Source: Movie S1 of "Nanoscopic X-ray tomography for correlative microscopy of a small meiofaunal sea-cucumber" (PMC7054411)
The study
The authors image a small sand-dwelling sea cucumber, Leptosynapta cf. minuta, fixed and embedded in resin, with a laboratory X-ray NanoCT setup, and compare the data with light microscopy of serial sections of the same specimen.

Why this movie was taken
It shows the living animal, as an overview to accompany the anatomical work. The animals come from bottom sand near Banyuls-sur-Mer, France, collected in spring 2014. It is a single-panel colour recording under a light microscope, on a dark background, with no stain or fluorescent marker described; it was edited afterwards to correct for vibrations. Two animals are in view in the first and last frames, with loose coloured particles around them that the paper does not identify. The animal has a worm-shaped trunk, with tentacles around the mouth at the front end. Body length is about 1 mm; no scale bar or clock is printed, and the frame interval and playback speed are not given. Whether either animal is the one later scanned is not certain.

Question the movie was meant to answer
What does the living animal look like, and what, if anything, do its body and tentacles do?

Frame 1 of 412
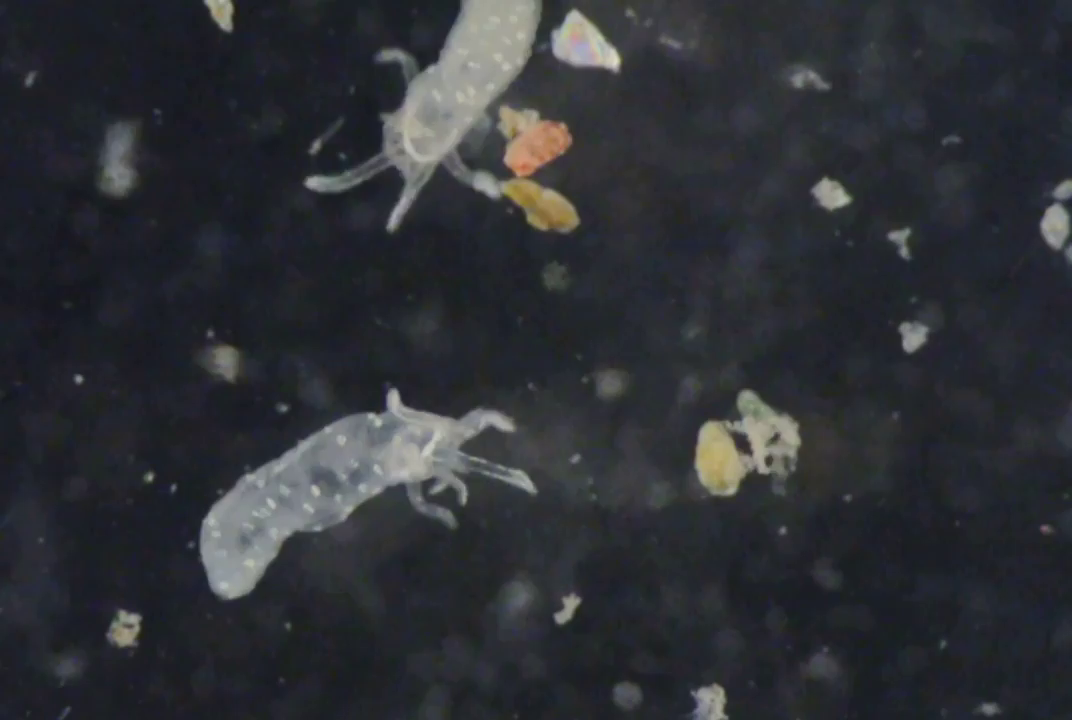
These two small synaptid sea cucumbers are worm-shaped holothurians without trunk tube feet. In this group, circular and longitudinal muscles squeeze and shorten a fluid-filled trunk. The tentacles are specialised tube feet: water-vascular fluid extends them, and muscles in their walls bend and retract them. Their sticky tips collect food and can grip sand, which suits life between grains.

Both animals have their tentacles out, so the feeding crown is not withdrawn. The tentacles differ in length and curvature, consistent with each being controlled separately. In the animal that runs out of view, one tentacle ends in a broad, pale tip at a brownish particle. It may be pressing a sticky tip against it, but a tip that is swollen anyway, or a chance overlap, would look the same.

The unstained body wall is translucent. The pale arc behind that animal's tentacle bases is probably part of the calcareous ring, which supports the pharynx and anchors muscles. The bright specks scattered along both trunks are probably skin ossicles, though glandular or sensory papillae could also look like this. The other animal's trunk is gently curved and rounded at the rear, neither tightly contracted nor fully stretched.

A single frame cannot show movement; the coming frames will test whether the tentacles reach, grip and pull, and whether the trunk follows.

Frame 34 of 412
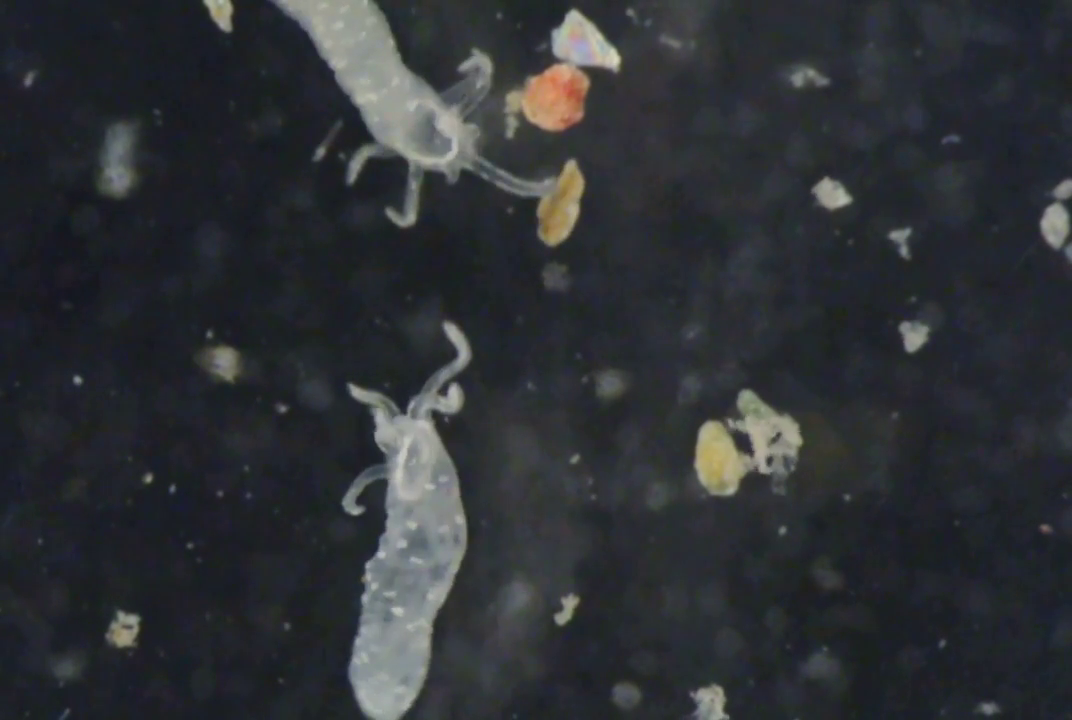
Both animals are actively searching with their tentacles and steering the front of the body. The freer animal turns its front through roughly a right angle. Its trunk bend reverses, and by the end the skin on the newly inner side is crinkled, as expected if longitudinal muscle shortens there while the fluid-filled trunk keeps its volume. The rear end swings far round late in the interval. Meanwhile the tip of its long forward tentacle hardly moves, so that tip may be gripping the dish floor and giving the trunk a pivot.

Its tentacles curl, straighten and lengthen out of step, supporting separate control of each. One stretches far ahead while others stay hooked.

The other animal first withdraws from the brownish particle, which stays put, so that contact did not hold firmly, if it was contact at all. The withdrawn tip is still swollen, so its breadth was not caused by pressing. Later a swollen-tipped tentacle reaches in between this particle and the reddish one. Both then turn and move apart beside it while more distant grains stay still, so it probably pushed or tugged them. The head then swings toward them, and one long tentacle reaches the brownish particle again. No particle has gone to the mouth.

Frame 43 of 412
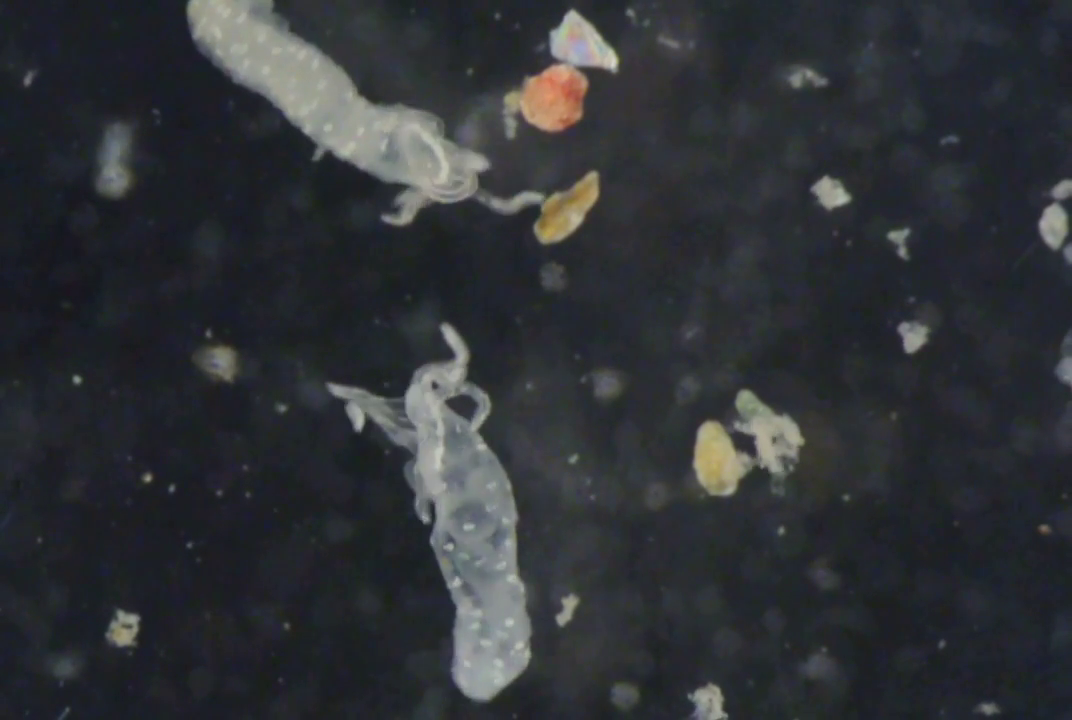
The tentacles now show both halves of a grip-and-release system. In the animal that runs out of view, a tentacle touching the brownish particle turns it, then withdraws and leaves it lying still in its new position. By the end a slender tentacle reaches it again. This makes real contact much more likely than overlap, although pushing and sticking cannot be separated. Sea cucumber tentacles, including those of the one relative in this order studied closely, carry secretory cells thought to stick to particles and then let them go [PMC9293300]. No particle is carried to the mouth.

The freer animal straightens the earlier bend and swings its rear sideways, while the same forward tentacle tip still stays almost in place. That tip is probably anchored to the dish, giving the trunk muscles a pivot, and the longer hold strengthens the case. The other tentacles keep refolding, and one hooked beside the trunk is drawn back.

In both animals the pale ring structure changes outline, from arc to oval or narrow line, suggesting the head tilts or rolls as well as bending sideways.

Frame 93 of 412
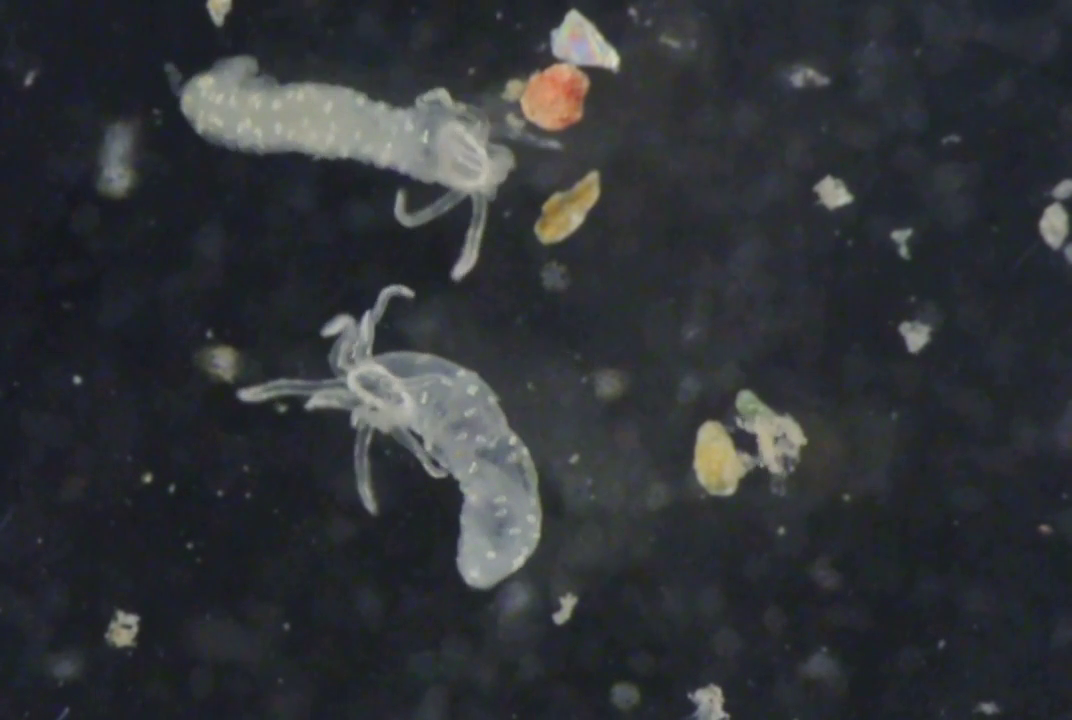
The freer animal is now moving, not just turning: its rear gains more ground toward the crown than the head gains forward, while nearby grains stay put, so passing water is unlikely to have carried it. The forward tentacle tip suspected of anchoring holds its place at first, even as its shaft rebends, then lets go as the head swings aside. This strengthens the case for grip and release. The trunk bows into a C as the rear follows, probably because longitudinal muscle shortens more on the inner side while some tentacles hold. By the end the tentacles splay in several directions and the ring appears as an open oval, so the crown has tilted.

The other animal releases the brownish particle, which again stays behind, and its tentacles probe near the reddish one. Its trunk then swings round, bringing a strongly bent or rounded hind region into view. The bumpy trunk edge suggests shortening. Neither animal is seen bringing a particle to its mouth, so searching and crawling explain this better than feeding.

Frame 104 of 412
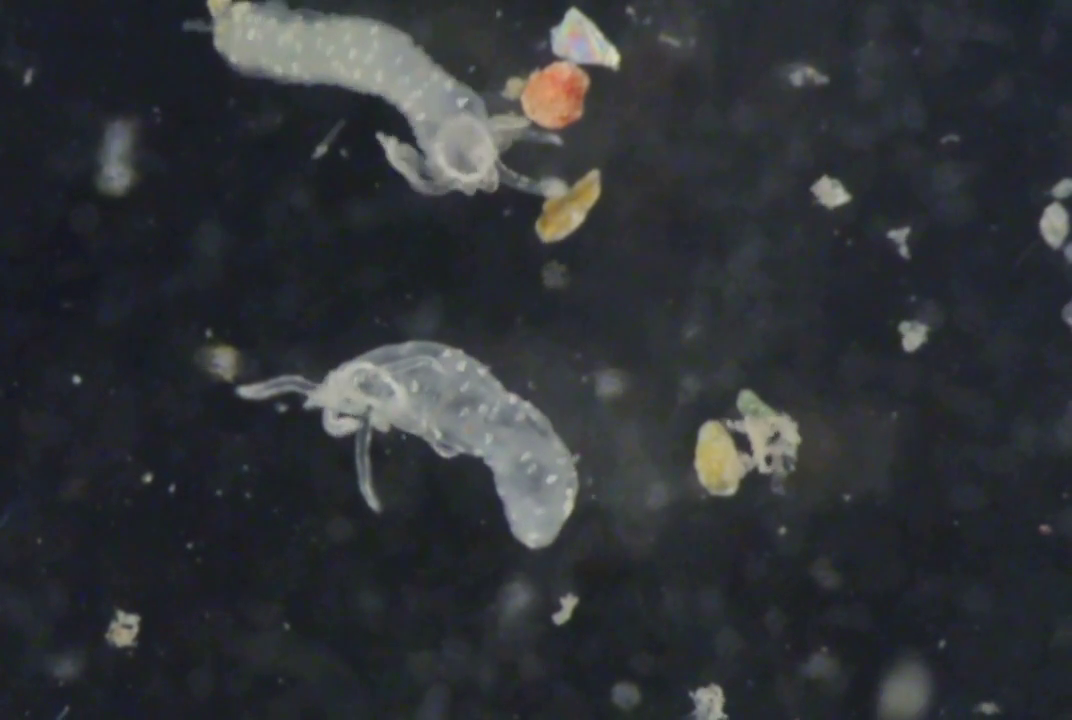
The freer animal now gives the clearest evidence of anchoring: the tips of two tentacles, one forward and one to the side, keep their places relative to nearby grains while the head and trunk move. The forward tentacle shortens between its fixed tip and the advancing crown, as expected if its wall muscles pull against an adhesive hold, though trunk muscle could also push the head forward. The C-shaped trunk partly straightens as its rear swings outward. Meanwhile the raised tentacles fold forward, then curl under the crown. They may be nearing the mouth or simply resetting for another reach; no food is visible.

The other animal extends a tentacle with a swollen, pale tip, which reaches the brownish particle without visibly moving it. Two other tentacles sweep backward together, their tips travelling freely, so this sweep is not a grip. Its trunk then swings and bends behind the head, and the ring opens from a narrow outline to nearly a circle, supporting head tilt or roll.

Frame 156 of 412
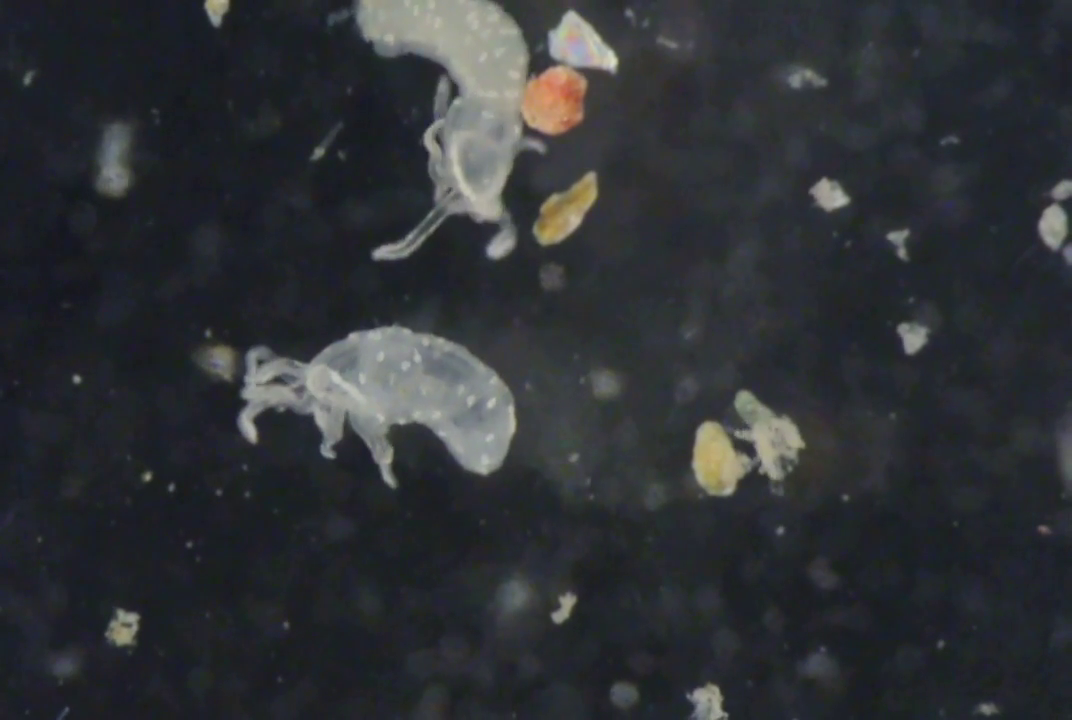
The freer animal completes a crawling step: the crown holds ahead while the shortened trunk brings up the rear. At first its two anchored tips stay in place and the rear lifts out of its bend with little forward gain. The tentacles that had curled under the crown reach forward again beside the held one, so that curling now looks more like resetting than feeding. Late in the interval the rear advances quickly and the trunk becomes shorter and plumper. Longitudinal muscle probably shortens while the enclosed fluid keeps its volume, widening the body. The side tip holds until this final pull, then has shifted or been replaced by another tentacle.

The other animal folds into a tight C, bringing its rear into view, then partly unfolds as its head swings away from the particles. One tentacle curls across the brownish particle and lets go, leaving it essentially where it was. That looks like probing or a brief grip; no food reaches the mouth.

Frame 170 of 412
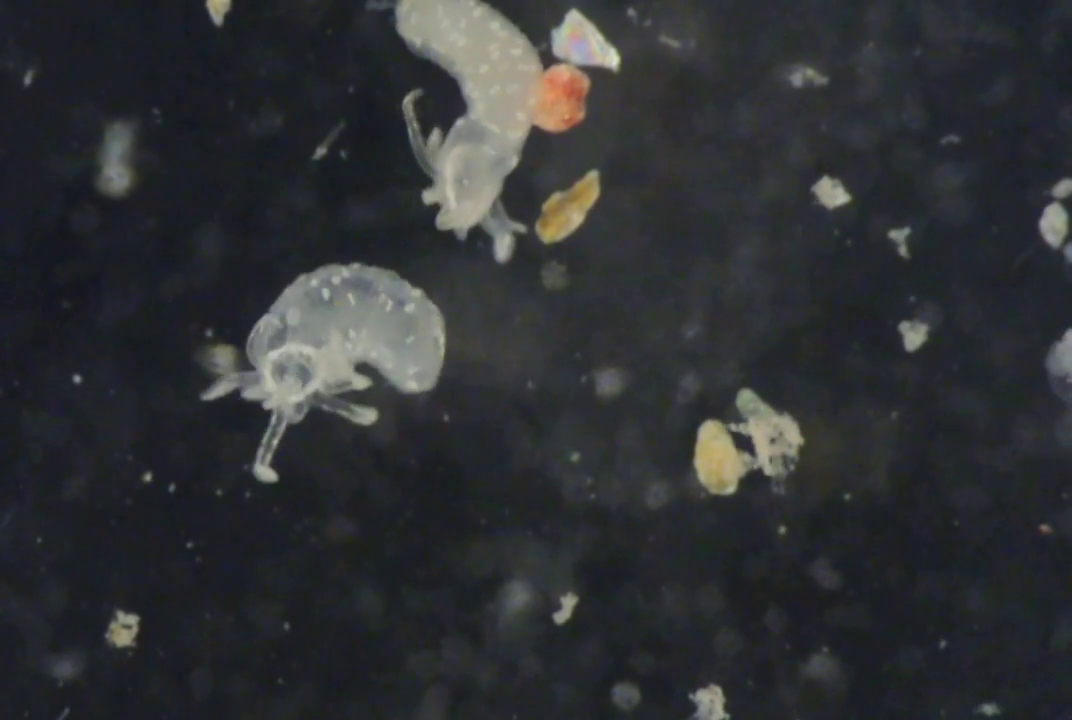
The freer animal turns its crown by releasing old holds and rolling its head. At first it changes little: the trailing side tentacle keeps its tip in place as the rear draws in slightly. That tip then lets go, and within a short time the trunk curls into a tight C. The ring opens from a slanted line to almost a circle and bright specks shift across the flank, so the trunk has probably rolled as well as bent. Uneven longitudinal muscle shortening could bend it, while tentacle pull may add the twist. A long tentacle with a swollen tip now points a new way and stays nearly still as the rear draws in, possibly a new hold.

The other animal now also anchors convincingly: one tentacle's tip stays beside the brownish particle, apparently on the dish, while its head moves. Meanwhile its long forward tentacle withdraws, and another unfolds sideways and sweeps back toward the trunk. No food reaches either mouth.

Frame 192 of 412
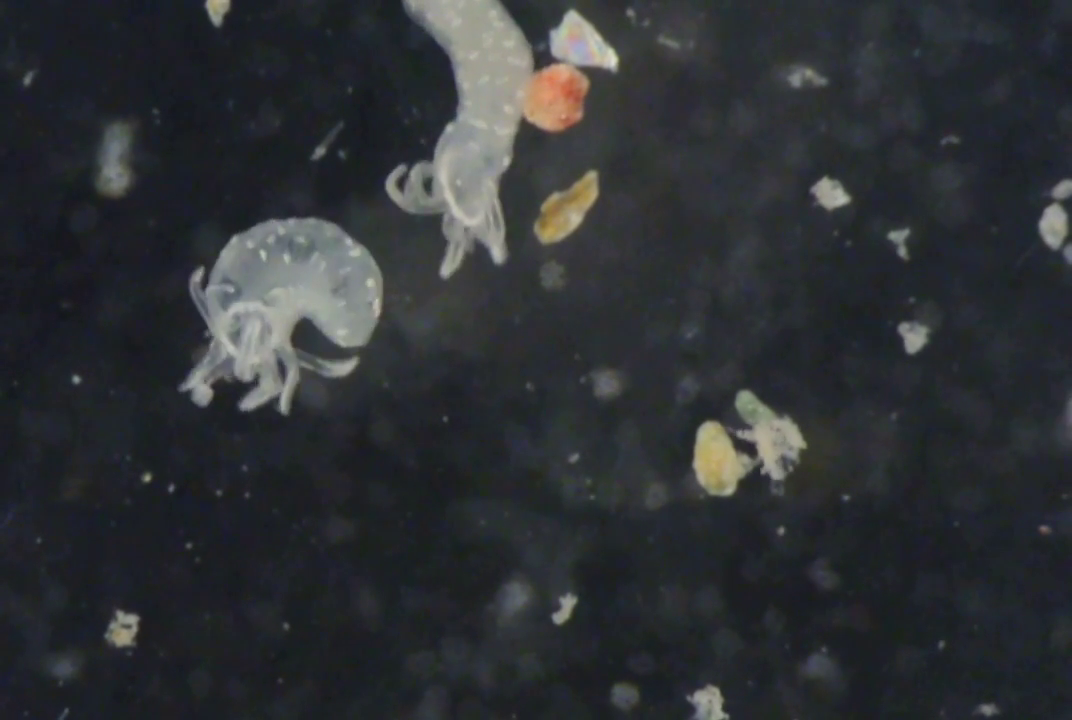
The two animals now appear to touch. The other animal extends a long tentacle to the freer animal's flank, draws it away, then briefly touches the same region with a second tentacle, which swings back and coils. The freer animal shows no abrupt recoil or obvious tug, so this looks like probing without a firm grip, although overlap at different depths remains possible. A further tentacle briefly reaches the brownish particle, while the tip beside it holds for a while before that tentacle folds.

The freer animal stays curled as its trunk shifts sideways, away from its neighbour. Its swollen-tipped tentacle travels sideways and then folds, weakening my suggestion of a new hold there; a different tentacle keeps its tip almost in place, a better anchor candidate. The folded tentacle loops over the crown near the mouth, and the crown then spreads again. This resembles the tentacle-to-mouth stroke used in feeding by related sea cucumbers, but no food or entry into the mouth is visible, so resetting or cleaning also fits.

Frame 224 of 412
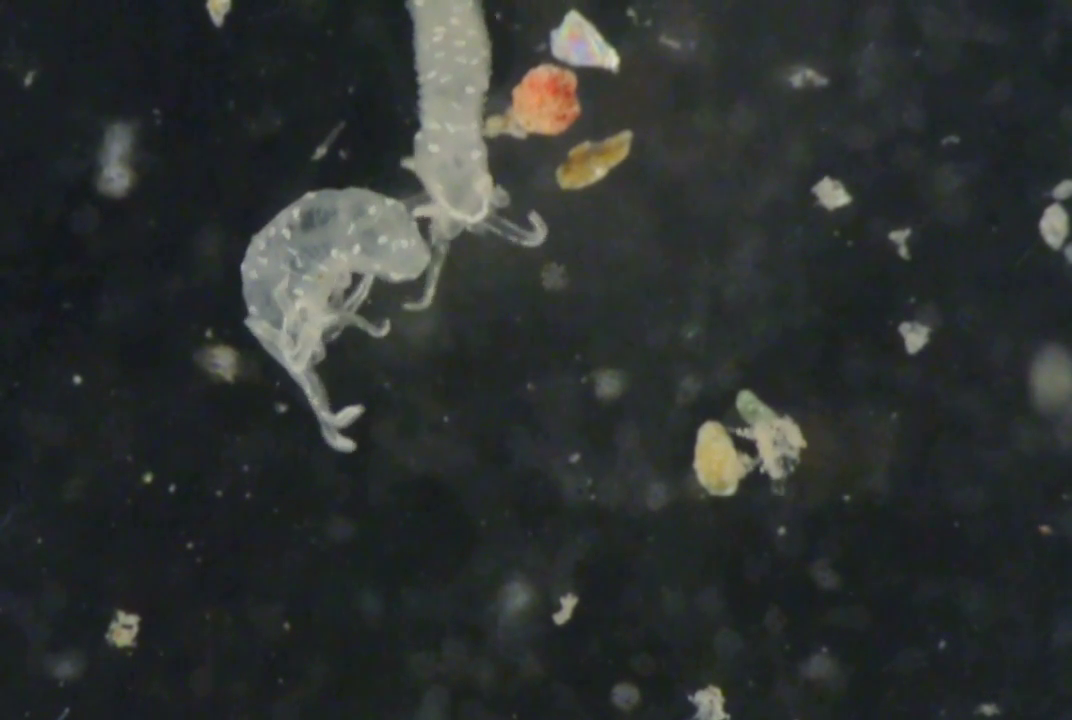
The contact between the two animals becomes convincing. Two of the other animal's tentacles reach the freer animal's rear, and the skin there is briefly drawn into a point toward them, as expected if an adhesive tip is pulling. The rear then comes right up against the neighbour's crown, while several of that neighbour's tentacles coil beside it. Pulling probably contributes, but the freer animal's whole body shifts the same way, so its own crawling may do much of the work. It may simply be treated as another surface to explore.

Another tentacle of the other animal plants its swollen tip on the brownish particle, which turns and moves outward before the tentacle lets go. Fluid pressure probably stiffens the tentacle enough to push as well as pull.

The freer animal's crown moves off a pale grain it had been lying over. That grain has kept its place since the movie began, so it says nothing about feeding. The animal's C then opens somewhat, and long tentacles stretch ahead; their tips still drift, so no new anchor is evident.

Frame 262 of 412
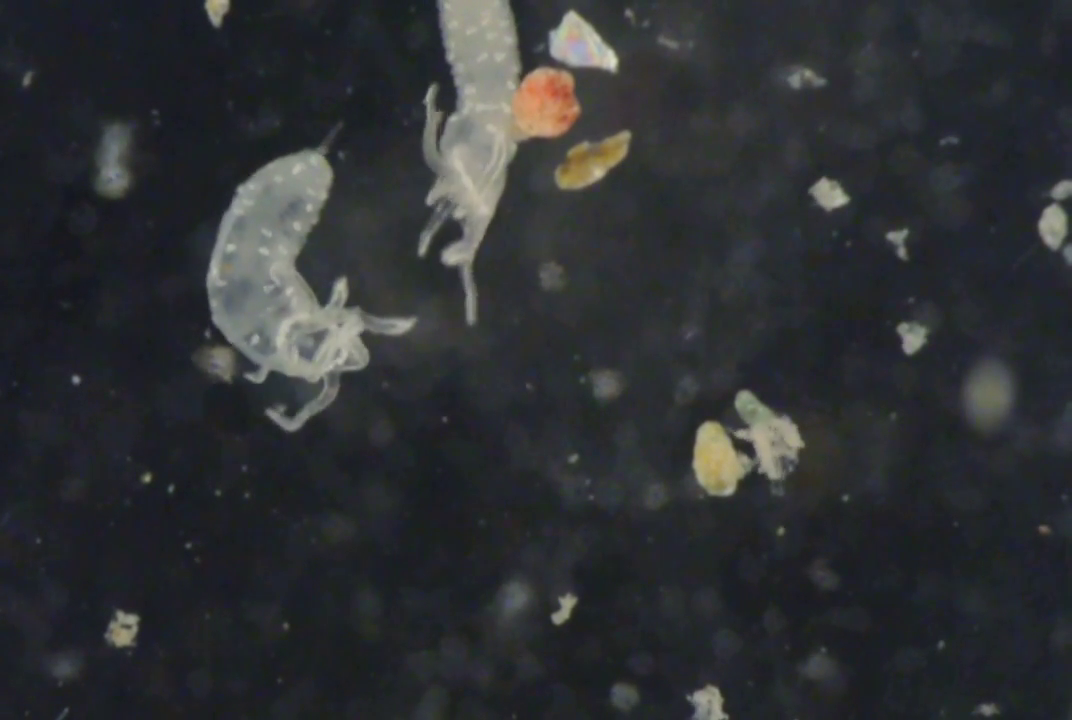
The freer animal uncurls out of its neighbour's reach. At first the neighbour's tentacle meets the tip of its rear. The rear then swings outward quickly and the tight C opens, probably as longitudinal muscle relaxes on the inner side and shortens on the outer. Later a neighbouring tentacle bridges the gap again, stretched long and thin to the rear, then lets go as the rear moves farther off. Such thinning suggests tension on a sticky tip, but the hold is too weak or brief to keep the animal there. This favours the animal's own muscles over pulling by the neighbour as the main driver.

Its crown has a new, better anchor candidate: one sideways tentacle keeps its tip almost in place while the crown edges toward it and the tentacle shortens. Other tentacles reach and refold freely.

The neighbour's front narrows behind the crown as it gathers several tentacles, then extends a slender one forward, probably searching anew. No food reaches either mouth.

